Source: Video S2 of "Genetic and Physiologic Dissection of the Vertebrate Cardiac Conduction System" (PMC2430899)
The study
The authors made a zebrafish line with a calcium sensor only in heart muscle, and use it to map electrical activity in intact living embryos and larvae at several ages, in wild type and in mutants.

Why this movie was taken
It is part of the basic description of wild-type hearts, here at 48 hours postfertilization (hpf). The line is Tg(cmlc2:gCaMP)s878; gCaMP fluorescence rises with calcium. Contraction was blocked with 10 mM 2,3-butanedione monoxime, applied 15 min before imaging. Single-plane widefield epifluorescence, one panel; the methods give 30 ms per frame for 48 hpf hearts. Each pixel is normalised between its own minimum and maximum over the series and colour-coded: white/red means activated (depolarized), blue/black means repolarized. The caption places the atrium upper right and the ventricle lower left. The frames carry no labels, clock or scale bar; the playback speed is not stated. The paper notes that yolk autofluoresces in this line, but does not label the large speckled area at right.

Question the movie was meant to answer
Where does the calcium signal appear in the heart at this age, what path does it take, and how fast does it move in each region?

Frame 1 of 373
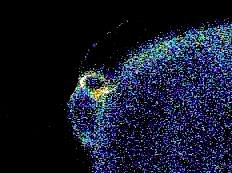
The two-day-old zebrafish heart has two chambers, each a thin muscle wall around a blood-filled lumen. In zebrafish generally, pacemaker cells where the veins enter the atrium fire spontaneously, and depolarization passes from myocyte to myocyte through gap junctions. It crosses the atrium, slows in the atrioventricular canal, then sweeps the ventricle, so the atrium can empty before the ventricle contracts. Each action potential opens L-type calcium channels, and gCaMP in the myocytes reports the resulting calcium rise, a slightly delayed proxy for voltage. Butanedione monoxime suppresses actomyosin force, so changes in signal should mostly reflect calcium rather than moving walls. The experiment asks where each wave starts, its route, and where it slows.

Here the heart is caught mid-cycle: calcium is high in a ring of myocardium around a dark centre, while the rounded ventricle below it is mostly near its minimum and the atrial region above it is dark. The ring lies where the two chambers meet, so it is probably the wall of the atrioventricular canal seen around its lumen. One frame cannot show whether its calcium is rising or falling. The large speckled area beside the heart is probably autofluorescent yolk, its noise amplified by per-pixel normalization, so its speckle should not be read as calcium activity.

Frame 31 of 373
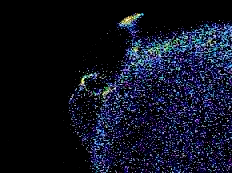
The heart finishes one cycle and starts the next. Calcium declines gradually in the ring of myocardium and fades to near-minimum in the ventricle below, consistent with repolarized myocytes clearing calcium through SERCA and the sodium-calcium exchanger. Then a small patch at the far upper end of the heart brightens, faint by frame 26 and strong by frame 31, with a weak extension down along the yolk side. This is probably the venous inflow, where pacemaker cells in zebrafish depolarize spontaneously and recruit neighbouring atrial myocytes.

That position makes the dark region between this patch and the ring the atrium, still mostly at rest, and supports reading the ring as the atrioventricular junction. Its myocytes hold calcium longer than the ventricle, perhaps because their action potentials are long or their calcium clearance slow, so the ring's signal is a remnant of the previous beat.

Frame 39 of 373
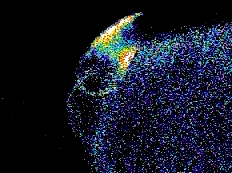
The new beat is now spreading through the atrium as a calcium wave, confirming that the dark region between the inflow patch and the ring was resting atrial muscle. From the inflow, activation advances down the outer wall, while a second focus on the yolk side strengthens from about frame 34. By frame 39 both are near maximum, and the myocardium between them is partly activated. The two are probably arms of one wave: weak signal along the yolk-facing edge rises after the inflow tip and just ahead of the yolk-side focus, so this edge links them although it shines dimly, perhaps because little muscle lies in focus there. A separate pacemaker is therefore not needed.

Signal falls off toward the front, probably because myocytes ahead have only begun admitting calcium and gCaMP responds with a lag. Meanwhile the atrioventricular ring keeps losing its remnant signal and the ventricle stays at rest, so the front has not visibly crossed the canal. Each acquired image is held for two or three movie frames, so this spread took only three image intervals, about 90 ms at 30 ms per image.

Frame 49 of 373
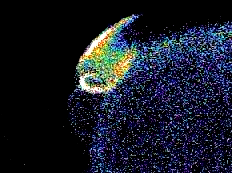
Activation has crossed the atrium and is now building in the ring, while the ventricle below remains at rest. The outer-wall and yolk-side foci joined through a band of activated myocardium by frame 41, which supports one front travelling around the atrial wall rather than independent beats. Both limbs then extended toward the ring, whose wall lit in patches from about frame 44 and was near maximum along its lower rim by frame 49. Rising after the atrium and before the ventricle fits the atrioventricular junction.

Nearly the whole outline of the ring begins to rise within one or two acquired images (about 60 ms), yet none of it has visibly spread into the ventricle. The impulse is thus probably meeting its delay beyond the ring's first activation, toward the ventricular side. At this age the zebrafish canal is enriched in connexins whose mammalian relatives form low-conductance gap junctions (PMC8558220), so weak coupling is a likely cause. Calcium-driven upstrokes are less distinctive, because both chambers also rely on them this early (PMC4161048). The ring's changing outline may include residual contraction, so its finest details are less certain. Meanwhile the inflow tip fades first, so atrial myocytes are recovering roughly in the order they fired.

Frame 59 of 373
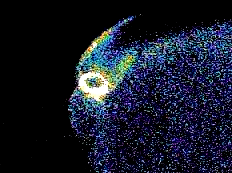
The impulse is now held up where the atrioventricular canal meets the ventricle, while the canal's myocytes complete their calcium rise and the atrium behind them recovers. The ring fills unevenly: its outer side and lower rim are already high at frame 51, and the atrial-facing and yolk-side parts catch up until the circle closes near maximum by frame 59. From about frame 54 activation also edges past the lower rim as a short bulge toward the ventricle, and by frame 59 the upper ventricle is slightly above rest, probably the first sign of its activation.

From the ring's first brightening to this ventricular signal takes frames 44 to 59, or six acquired images, about 180 ms at 30 ms each. In a similar time the atrial wave covered roughly six times the distance that separates the lower rim from the upper ventricle, which is direct evidence of slowing here, although some of the canal's path may run through depth and be foreshortened. Meanwhile calcium falls across the atrial body, lingering along its outer and yolk-side walls. That delay would let an uninhibited atrium finish emptying before the ventricle contracts.

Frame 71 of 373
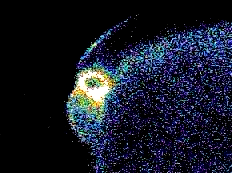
The impulse is leaving the atrioventricular canal and activating the ventricle, while the atrium returns to rest. The upper ventricle fills along two sides: the outer wall beside the ring rises from about frame 61 and is clearly active by frame 65, while the bulge from the ring's lower rim lengthens on the yolk side. The far end of the ventricle also starts to rise at about frames 64–66, only two or three acquired images after the upper part, so by frame 71 the whole chamber is active, with the level falling off away from the canal. This supports reading the faint signal at frame 59 as the first ventricular activation.

The lag along the chamber is short, under about 100 ms, whereas each region takes longer than that to climb. The gradual rise therefore probably reflects slow calcium entry and gCaMP lag more than slow spread between myocytes. Butanedione monoxime can also reduce L-type calcium current, so it may slow this further. The canal stays near maximum, weakening slightly on its yolk side, while atrial calcium lingers mainly along the outer wall. Its myocytes thus hold calcium well after the atrium has recovered, as the earlier remnant suggested.

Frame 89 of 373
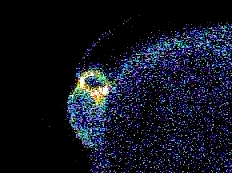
The ventricle reaches its calcium peak from canal to far end, and the heart is now turning to recovery. Signal spreads along the outer wall by frame 74, and the far end, already rising, stands out as a patch by about frame 77 and is highest near frame 84, about 10 to 13 frames (some 150 ms) after the upper ventricle. By frame 89 the upper and middle parts have faded while the far-end patch lingers, suggesting that ventricular myocytes recover roughly in the order they fired.

The ventricle reaches only intermediate levels. Noise in dim myocardium can set a pixel's maximum, so this may not mean a small calcium transient; butanedione monoxime could also reduce calcium entry.

The canal now clears calcium too, fading most on its atrial-facing and yolk sides, while its outer side and lower rim stay high. It still outlasts the ventricle although it fired first, which fits a longer action potential or slower calcium removal there. Much of its wall sat at the top of the display scale for many frames, however, so the length of its plateau is uncertain. The atrium is almost fully at rest, with no new inflow activation yet.

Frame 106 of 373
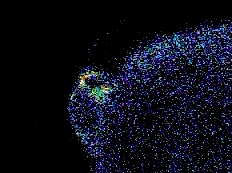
The heart is in electrical diastole: the atrium rests, the ventricle completes its recovery and the canal myocytes slowly clear calcium. The ventricle's far-end patch lingers to about frame 97 and then dims, leaving the chamber near its minimum with only faint signal along its outer edge, which supports recovery following activation order. The canal declines more gradually. Its atrial-facing, yolk-side wall drops first, so by frame 106 the ring has broken into an outer arc and a weaker lower rim with its ventricular bulge. This resembles the remnant at the movie's start, confirming that late canal calcium recurs from beat to beat.

No inflow activation has returned 75 frames after the last strong inflow signal, which is 30 acquired images or about 0.9 s at 30 ms each. Untreated embryos at 48 hpf beat about 137 times per minute, once every 0.44 s (PMC13262856), so this pause already exceeds two normal cycles. Butanedione monoxime or cooling has probably slowed the pacemaker.

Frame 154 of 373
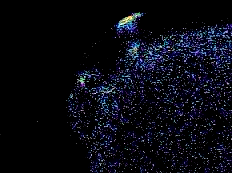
The pacemaker has fired again after a long diastole, starting a second beat at the same end of the heart as the first. A trace of calcium appears at the extreme inflow tip by frame 138, extends a little along the outer wall by frame 146, and is strong by frame 154, when the yolk-side focus is also emerging. The outer inflow leading the yolk-side focus on both beats favours one dominant pacemaker region with a repeatable exit route. The faint early signal may be a few leading cells, or slow calcium entry during pacemaker depolarization; gCaMP cannot separate these.

One cycle therefore lasts about 123 movie frames, or 49 acquired images. At 30 ms each that is about 1.5 s, or 41 beats per minute, well below the roughly 137 per minute of untreated embryos at this age (PMC13262856), so the rate is slow even on the corrected timebase.

The canal decays to weak remnants on its outer side and lower rim, still not fully cleared as the next beat begins, while the ventricle and most of the atrium rest.

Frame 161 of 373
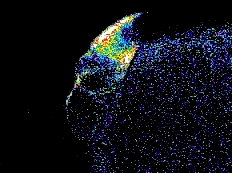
The second atrial beat is repeating the route of the first, so myocytes are again recruited in order from the inflow. Calcium advances down the outer wall through frame 159, while the yolk-side focus strengthens from frame 156. A weak band links them by frame 159, and by frame 161 both are near maximum with the muscle between them at intermediate levels. Strong inflow signal to joined foci takes about 7 frames here, three acquired images or about 90 ms and close to the first beat, which points to stable coupling.

The yolk-side focus again rises before the muscle between it and the outer wall. The yolk-facing edge nearest the inflow stays low in level but not silent: its weak signal rises after the inflow tip and before the focus, as on the first beat. The wave probably therefore runs continuously down this edge, through muscle that is thin or partly out of focus, rather than starting at a second early site.

Faint signal now reaches the canal's atrial side, too weak to call activation. A thin rim along the ventricle's outer edge probably reflects slight wall movement, because the chamber inside remains at rest.

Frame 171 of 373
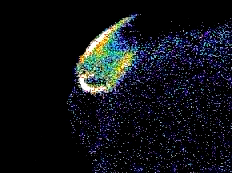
The second impulse has crossed the atrium and entered the atrioventricular canal, while the ventricle still waits at rest. The muscle between the two atrial foci fills by frame 164, and activation then runs toward the canal along both the outer and yolk-side walls. Canal myocytes reach intermediate, patchy levels by frame 166; the outer side and lower rim rise by frame 169 and are near maximum by frame 171, with the atrial-facing and yolk sides lagging as on the first beat. Strong inflow signal to a bright lower rim takes about 17 frames, against 18 before, so conduction timing is reproducible, probably through fixed coupling and channel properties.

The atrium is already recovering: the inflow tip, yolk-side focus and muscle between the foci dim, while the outer wall stays high. The canal's dark opening narrows, perhaps through residual contraction. The thin ventricular rim fades without activation spreading inward, supporting wall movement as its cause.

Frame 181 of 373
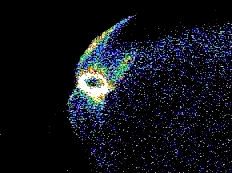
The second impulse has filled the atrioventricular canal and is just entering the ventricle, while the atrium behind it repolarizes. Canal myocytes on the outer side and lower rim lead, high calcium extends to the yolk side by frames 174–176, and the atrial-facing wall fills last, closing the ring by about frame 181. These differences are small: most sides began to rise within about one acquired image of each other, and the later sides reach half level only one to three images (30–90 ms) after the lower rim. The impulse may enter mainly along the outer wall and spread around the ring, but slower calcium entry in the late cells or overlapping atrial muscle could look the same.

The longer delay comes on the ventricular side of the ring. The bulge below the lower rim is clear by frame 176, about three images after the rim itself, and by frame 181 the upper ventricle is weakly active. Canal entry to first ventricular signal again takes about 15 frames, six images or 180 ms, so the delay is a stable property of this tissue. Meanwhile the atrial body nears rest, with calcium lingering along its outer and yolk-side walls.

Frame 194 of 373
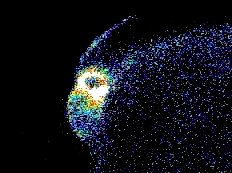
The second impulse is passing from the atrioventricular canal into the ventricle by the same two-sided route as the first. Ventricular myocytes beside the canal's outer side rise by frame 185, while the bulge below its lower rim strengthens. By frame 190 intermediate calcium joins the two across the upper chamber, with a gradient falling toward the far end. First ventricular signal to this stage takes about 12 frames, or five acquired images, on both beats, so the exit from the canal is as reproducible as its delay.

The far end begins to rise at about frames 184–186, two or three images after the upper chamber, and by frame 194 it is active though still the weakest part. Excitation has therefore run the length of the ventricle within about 100 ms of entering it, much faster than it left the canal, as on the first beat.

Canal myocytes mostly stay near maximum, but those on the yolk side begin to decline. The atrium is nearly at rest, its outer wall clearing last, so little atrial calcium remains while the ventricle activates.

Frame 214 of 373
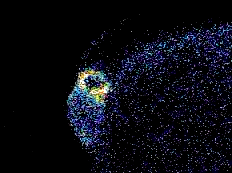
The second beat reaches its calcium peak at the far end of the ventricle, and both ventricle and canal then turn to clearing calcium. Intermediate signal extends down the chamber by frame 201, strongest near the canal and along its outer edge, and the far end peaks around frames 201–204, about 47–50 frames after strong inflow signal, against about 53 on the first beat. The far end is now brighter than the muscle just above it, but it had begun to rise after that muscle, so its brightness does not show that the wave arrived there first; per-pixel normalization or more muscle in focus could raise it.

By frame 214 mid-ventricle is dimmest, while weak calcium persists near the canal as well as at the far end. This weakens my earlier claim that ventricular recovery simply follows activation order: myocytes next to the canal may share its slow calcium removal, though out-of-focus canal light could contribute.

Canal myocytes decline from about frame 201, most on the atrial-facing and yolk sides, again leaving the outer side and lower rim highest. The atrium is at rest.

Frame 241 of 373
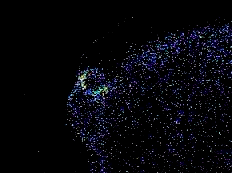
The heart is back in electrical diastole: ventricular myocytes finish recovering while canal myocytes work through a long calcium tail. Mid-ventricle is near rest by frame 227. Muscle beside the canal dims over the same frames, and the far end fades last, by about frame 237. Because the muscle beside the canal did not outlast the far end, its earlier persistence was more likely out-of-focus canal light than slow calcium removal of its own, so recovery in activation order regains support.

The ventricular bulge disappears, and the ring again breaks into an outer arc and a lower-rim remnant, about 75 frames after strong inflow signal, as on the first beat. The two parts of the canal behave differently. The lower rim, once it starts to fall, halves about every 10 to 12 frames, much like the ventricle, so it is late mainly because its high phase lasts longer; a longer action potential could do this, although a signal clipped at the top of the display would look similar. The outer side takes two to three times as long to halve, which suggests slower calcium removal there, or other tissue overlapping that edge. The inflow remains silent.

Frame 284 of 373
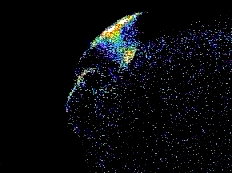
The pacemaker has started a third beat from the same inflow tip, and atrial myocytes are being recruited along the established route. A trace of calcium appears there at about frame 270 and is strong by frame 277, roughly 123 frames after the second beat's strong inflow signal, matching the previous interval. This regularity favours one stable, slowed pacemaker.

At frame 277 weak signal also reaches down from the tip toward the faint yolk-side focus, suggesting a connecting path through dim or out-of-focus wall rather than a second pacemaker. Seven frames later the outer wall and yolk-side focus are high and joined through intermediate muscle, as at the same stage of beat two.

The canal's remnants weakened but did not fully clear before this beat. The thin line along the ventricle's outer edge sharpens again as the atrium activates, while the chamber inside stays at rest. Its recurrence at this phase suggests residual atrial contraction tugging the wall, not early ventricular activation.

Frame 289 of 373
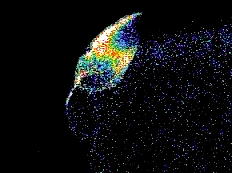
The third impulse is sweeping quickly through the atrium and reaching the atrioventricular canal. Atrial myocytes between the outer and yolk-side foci rise to intermediate-to-high calcium within two frames, and by frame 289 they form a strong band with a falling gradient ahead of it. Such rapid recruitment suggests well-coupled atrial muscle, and the canal's roughly 15-frame delay on earlier beats contrasts with it.

Canal myocytes on the outer and atrial-facing sides are now patchily intermediate, while the lower rim stays weak. This stage comes about 12 frames after strong inflow signal, as on beat two. The brightest outer-side spots overlap the previous beat's remnant, so residual calcium or wall movement may add to them.

The yolk-facing edge nearest the inflow is again mostly low, perhaps because little gCaMP-expressing muscle lies in focus there. The thin ventricular rim brightens then shortens without spreading inward, consistent with wall movement over a resting ventricle.

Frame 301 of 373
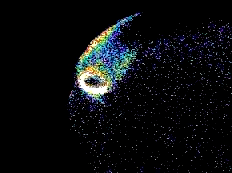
The third impulse has filled most of the atrioventricular canal and is held at its ventricular side, while the atrium behind repolarizes. Canal myocytes on the outer side and lower rim reach high calcium by frame 295. High signal extends to the yolk side by frame 299, and the atrial-facing wall, still uneven, nearly closes the ring by frame 301. A third repeat of this order shows that the stagger around the ring, about 60–90 ms, is real, and fits entry mainly along the outer wall, although slower calcium entry in the late cells, or atrial muscle overlapping the ring in this widefield view, could produce it too.

Faint signal now extends below the lower rim, about 24 frames after strong inflow signal against 22 on beat two, a difference of no more than one acquired image. The impulse is probably nearing the ventricle, whose body remains at rest.

Calcium falls first at the inflow tip and in the middle of the atrium, then at the yolk-side focus, and last along the outer wall. The still-active canal does not visibly re-excite the atrium, probably because atrial myocytes remain refractory early in this interval. The thin ventricular rim has faded again, supporting wall movement.

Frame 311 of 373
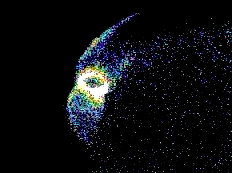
The third impulse has left the atrioventricular canal and is activating the ventricle, while the atrium returns toward rest. Weak calcium signal appears in the upper ventricle between frames 301 and 304, about 27 frames after strong inflow signal, as on beat two, and fades out below mid-chamber. It reaches the far end by about frames 309–311, two or three acquired images later, while the level behind it climbs, most along the outer wall beside the canal and in the bulge below the lower rim. By frame 311 intermediate signal joins these two sides.

Excitation thus travels the length of the ventricle in under 100 ms, far faster than it crossed the short gap out of the canal, so ventricular myocytes are probably well coupled. The slower climb in each region probably reflects calcium entry and gCaMP lag, although scattered canal light could add to the early signal beside the canal.

Canal myocytes on the atrial-facing wall catch up and close the ring. Atrial calcium fades from the yolk-side focus and persists mainly along the outer wall.

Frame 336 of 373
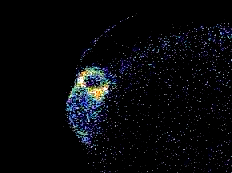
The third beat reaches its calcium peak at the far end of the ventricle, and both ventricle and canal then turn from calcium entry to removal. Ventricular myocytes near the canal are highest around frames 319–323. The far end passes half of its rise by about frame 314 and is strongest around frames 326–328, about 50 frames after strong inflow signal, close to earlier beats. It trails the upper ventricle by about three acquired images at half level, as before, which supports rapid ventricular spread followed by a slow calcium rise. By frame 336 mid-ventricle has dimmed, while a far-end patch lingers, as expected if recovery roughly follows activation.

Canal myocytes begin declining around frame 323, and by frame 336 the atrial-facing and yolk sides are well below the outer side and lower rim, a third repeat of this pattern. The consistency suggests fixed regional differences in repolarization or calcium handling. The canal's opening looks rounder, perhaps as residual contraction relaxes, though fading inner-edge signal could mimic this. The atrium is nearly at rest, with only its outer wall faintly outlined.

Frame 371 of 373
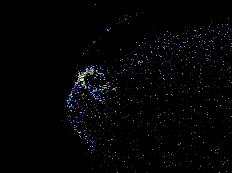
The heart ends the movie in a third electrical diastole, with ventricular myocytes reaching rest while canal myocytes again work through a long calcium tail. Mid-ventricle dims first and the far end follows about 5 to 10 frames later, a lag much like that of the earlier beats, leaving only faint signal by about frame 359, mainly along the outer edge and far end. Ventricular recovery in activation order is therefore supported a third time, though the lag is only two to four acquired images.

In the canal, the lower rim and its ventricular bulge lose most of their calcium between frames 342 and 359, whereas the outer side declines more slowly, still bright in part at frame 359, and survives as patches at frame 371. The yolk side filled late but was the first to drop, while the outer side filled early and drops last, so activation order cannot explain the canal's decay. Regional differences in action potential duration or calcium removal are more likely.

The inflow is still silent about 94 frames after its strong signal, as expected from the roughly 123-frame cycle, so no fourth beat is seen.

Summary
The heart coordinates two pumps by passing one impulse through myocytes with different conduction and recovery properties. Three beats began at the outer inflow, with strong calcium signal at frames 31, 154 and 277. The 373 movie frames hold only 150 distinct images, each shown for two or three frames, so each cycle is 49 images, about 1.5 s (41 beats per minute) if each image is 30 ms. Averaged over the beats and timed at half level, the signal leaves the inflow tip and runs to the end of the outer atrial wall in about 0.18 s. It reaches the canal's lower rim at 0.23 s, the upper ventricle at 0.4 s and the ventricle's far end at about 0.53 s. The beats repeated this order within an image or two in most places, so the route and delay are stable tissue properties. The atrium recovered while the canal and then the ventricle were active. Canal myocytes held calcium longest, leaving remnants into the next beat. Each long diastole ended with pacemaker firing; the movie stops before a fourth beat.

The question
The movie answers origin and path fairly clearly, and speed in relative terms. Calcium first appears at the outer inflow and spreads along the outer and yolk-side atrial walls to the canal, most of whose ring starts to rise within about two images. It then enters the ventricle on two sides and runs to the far end (frames 31–84, 154–204, 277–328). The slow step is the exit from the canal: about six images (180 ms) from the lower rim to the upper ventricle. The atrial wave crosses over six times that distance in a similar time. The ventricle is crossed in about two to four images, roughly four to six times faster than the canal exit, so its long calcium rise is mostly slow local calcium entry and sensor lag, not slow spread. Without a scale bar, with one focal plane, and with a canal whose path may run through depth, absolute velocities cannot be given, and the ratios are approximate.

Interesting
1. Canal myocytes activate before the ventricle but retain calcium longer. Once falling, the lower rim clears about as fast as the ventricle, so it mainly has a longer high phase, whereas the outer side really does fall two to three times more slowly. The yolk side fills late yet drops first. The pattern repeats on every beat, but the plateau could be exaggerated because much of the ring sits at the top of the display scale, and bleaching or overlapping tissue could distort decay. Simultaneous voltage and unsaturated ratiometric calcium imaging would separate a long action potential from slow removal.

2. A yolk-side atrial focus brightens before the muscle between it and the outer wall. Weak signal along the yolk-facing edge rises in sequence from the inflow to this focus on all three beats, which favours one continuous wave through thin or out-of-focus muscle over a second early site; I hold this with fairly good confidence. Isl1-positive pacemaker cells form a ring at the zebrafish sinoatrial junction (PMC3473062), so a ring with two exits remains possible. Fast light-sheet imaging with an Isl1 reporter, followed by local ablation of the leading inflow cells, would test it.

3. The beat is slow but very regular: about 41 per minute against roughly 137 in untreated 48 hpf embryos (PMC13262856). This suggests one stable pacemaker slowed by butanedione monoxime or cooling. The regularity is secure; the absolute rate depends on each distinct image being one 30 ms acquisition. Brightfield rates before and after the drug, at controlled temperature, compared with *tnnt2a* morphants (non-contracting without drug), would test this.

